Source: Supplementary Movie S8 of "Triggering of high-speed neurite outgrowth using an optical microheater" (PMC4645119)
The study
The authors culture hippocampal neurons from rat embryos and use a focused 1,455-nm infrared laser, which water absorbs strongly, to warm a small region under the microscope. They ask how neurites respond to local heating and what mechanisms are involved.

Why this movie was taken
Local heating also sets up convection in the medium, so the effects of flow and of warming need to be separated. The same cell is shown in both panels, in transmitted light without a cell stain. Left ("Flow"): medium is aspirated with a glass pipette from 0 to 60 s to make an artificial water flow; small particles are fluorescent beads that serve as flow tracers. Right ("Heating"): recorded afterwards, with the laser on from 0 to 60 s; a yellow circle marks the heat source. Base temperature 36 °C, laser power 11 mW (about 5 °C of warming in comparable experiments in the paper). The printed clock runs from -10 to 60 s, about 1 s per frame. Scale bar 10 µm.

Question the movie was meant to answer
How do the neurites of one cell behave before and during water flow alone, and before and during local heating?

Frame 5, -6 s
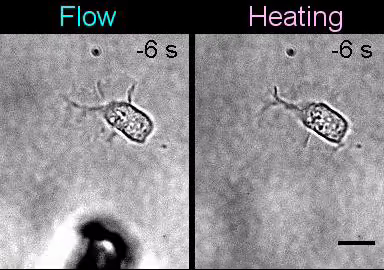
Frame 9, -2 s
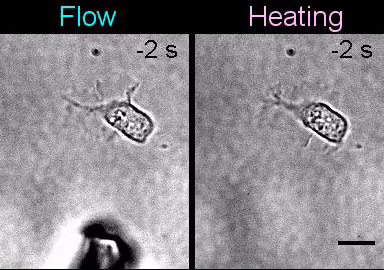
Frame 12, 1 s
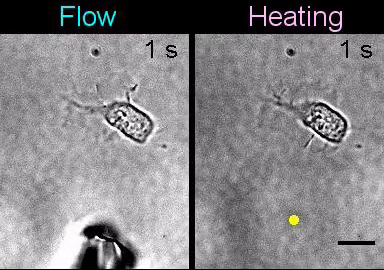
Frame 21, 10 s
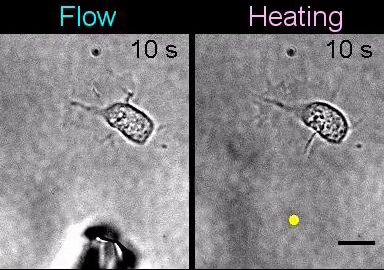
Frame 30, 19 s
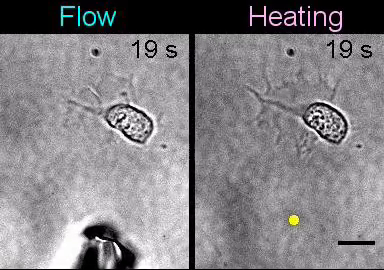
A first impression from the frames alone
A thin scalloped veil seems to be present before the laser and may be the source of the 'new' neurites. Seen: faint dots and an arc lie above the soma before 0 s. From about 12 s the border is clearer, with ribs joined by concave arcs, and by 30-36 s the ribs stand out as separate filaments. Established: young neurons can turn a flat lamella into discrete processes by bundling and collapse between ribs. Inference: part of the apparent extension may be condensation of an existing, nearly invisible lamella into visible ribs. That would explain visible growth faster than polymer assembly, and would make heat a trigger of segmentation as well as of outgrowth.

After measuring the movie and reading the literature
Heated neurites grow past an existing thin veil
A nearly invisible scalloped border, probably the edge of a thin membrane skirt, surrounds this one young neuron before any heating, but most of the heat-induced filament length appears beyond it instead of being carved out of it.

Young neurons often sit in a thin skirt of membrane that bright-field light barely shows. The first reader suspected such a skirt around this cell before the laser, and proposed that the 'new' neurites are that skirt condensing into ribs.

First, what cannot be settled. S8 has no membrane stain, so a continuous sheet behind the border is inferred. The membrane test could only be made in other cells.

The border itself is real in this one cell. It appears in pre-laser averages and in the Flow panel. With the shared static background removed, a scalloped outline runs above and below the soma; its upper arc is darker than each of 500 optimised background paths, though only by a modest margin. All three membrane-labelled movies opened (S1, S10, S12) show sheets before heating.

The bold idea fails as the main cause. In S8, line length inside the old outline goes from 57-61 um to 41-56 um, whereas outside it rises from about 1 to 25-44 um; with flow alone it stays at 1-8 um. The upper border stays put or advances about 1 um, and arcs between ribs remain. The outline is hand traced, and background removal can hide stable ribs inside it.

The labelled cells agree, 3 of 3. In S1 about 80% of the added thin length lies outside the membrane present just before heating, and about 70% outside everything covered in the preceding minute. In S10 and S12 nearly all of it does by the same kind of mask, which misses ribs inside surviving web.

Collapse of sheet into filaments is clear in only one of the three. In a fan of S1 the web falls from 779 to 207 px by 32 s, mostly after the filaments have lengthened, and its brightness drops far more than the soma's. But the fan is already thinning by 16 s. S10 loses only 6% of its web. S12 loses 8%, no more than it lost spontaneously before heating. So these movies do not show heat as a general trigger of segmentation, and the order of steps rests on one fan.

The paper already holds most of this: hand-like growth cones becoming branches (Fig. S1b) and near-balanced membrane gain and loss, +15.1% and -12.4%, n = 14 (Fig. 5b, Table S3). Fork-like growth cones without lamellipodia are known after Capzb2 silencing, and segmented actin meshwork after myosin II inhibition. What remains is the faint border in S8 and the footprint comparison: a useful caution, largely ordinary.

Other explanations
1) Condensation of an invisible lamella supplies most of the apparent extension (first reader): about 8%. For: in S1 one fan breaks into filaments (web 779 to 207 px by 32 s). Against: 4 of 4 cells gain mostly outside the footprint; S8 arcs persist. 2) Condensation adds a minor part of visible length (20-30% in S1; not detected in S8, S10 or S12): about 60%, compatible with the main explanation. 3) Border is speckle or focus: about 4%; it survives background removal, differs between panels and precedes the laser. 4) Row of short filopodial tips with no sheet between: about 15%; not testable in bright field. 5) Convection: disfavoured; stronger aspiration flow did not do it in this cell or in n = 8 in Fig. S6.

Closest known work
PMC4645119 (source; main text opened to about 24,000 characters plus passages): same cells and stimulus; reports hand-to-branch conversion and near-balanced membrane gain and loss. Left over: the faint border in S8 and the inside/outside partition of length, both small additions. PMC2748697 (opened by passages): hippocampal growth cones without lamellipodia become fork-like after Capzb2 silencing; similar end shape, different cause, assessed 48 h after transfection. PMC5800654 (opened by passages): peripheral F-actin meshwork becomes segmented after myosin II inhibition on stiff substrate; similar segmentation, no heat. Lamella segmentation in neurite initiation is established knowledge; my searches found no open paper dedicated to it.

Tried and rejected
Single-frame reading of the border (too noisy). Polar kymographs of absolute contrast (dominated by static speckle). Border test without background removal (weak). First footprint count (panel-edge artefact; redone). Heat as a general trigger of segmentation: narrowed to S1. S10 web rose from 3975 to about 4500 px, then ended at 3751 (3425 after cooling). S12 web fell from 7602 to 6663 px before heating, rose to 7602, then ended at 6132; so spontaneous web change is as large as the net change during heating.

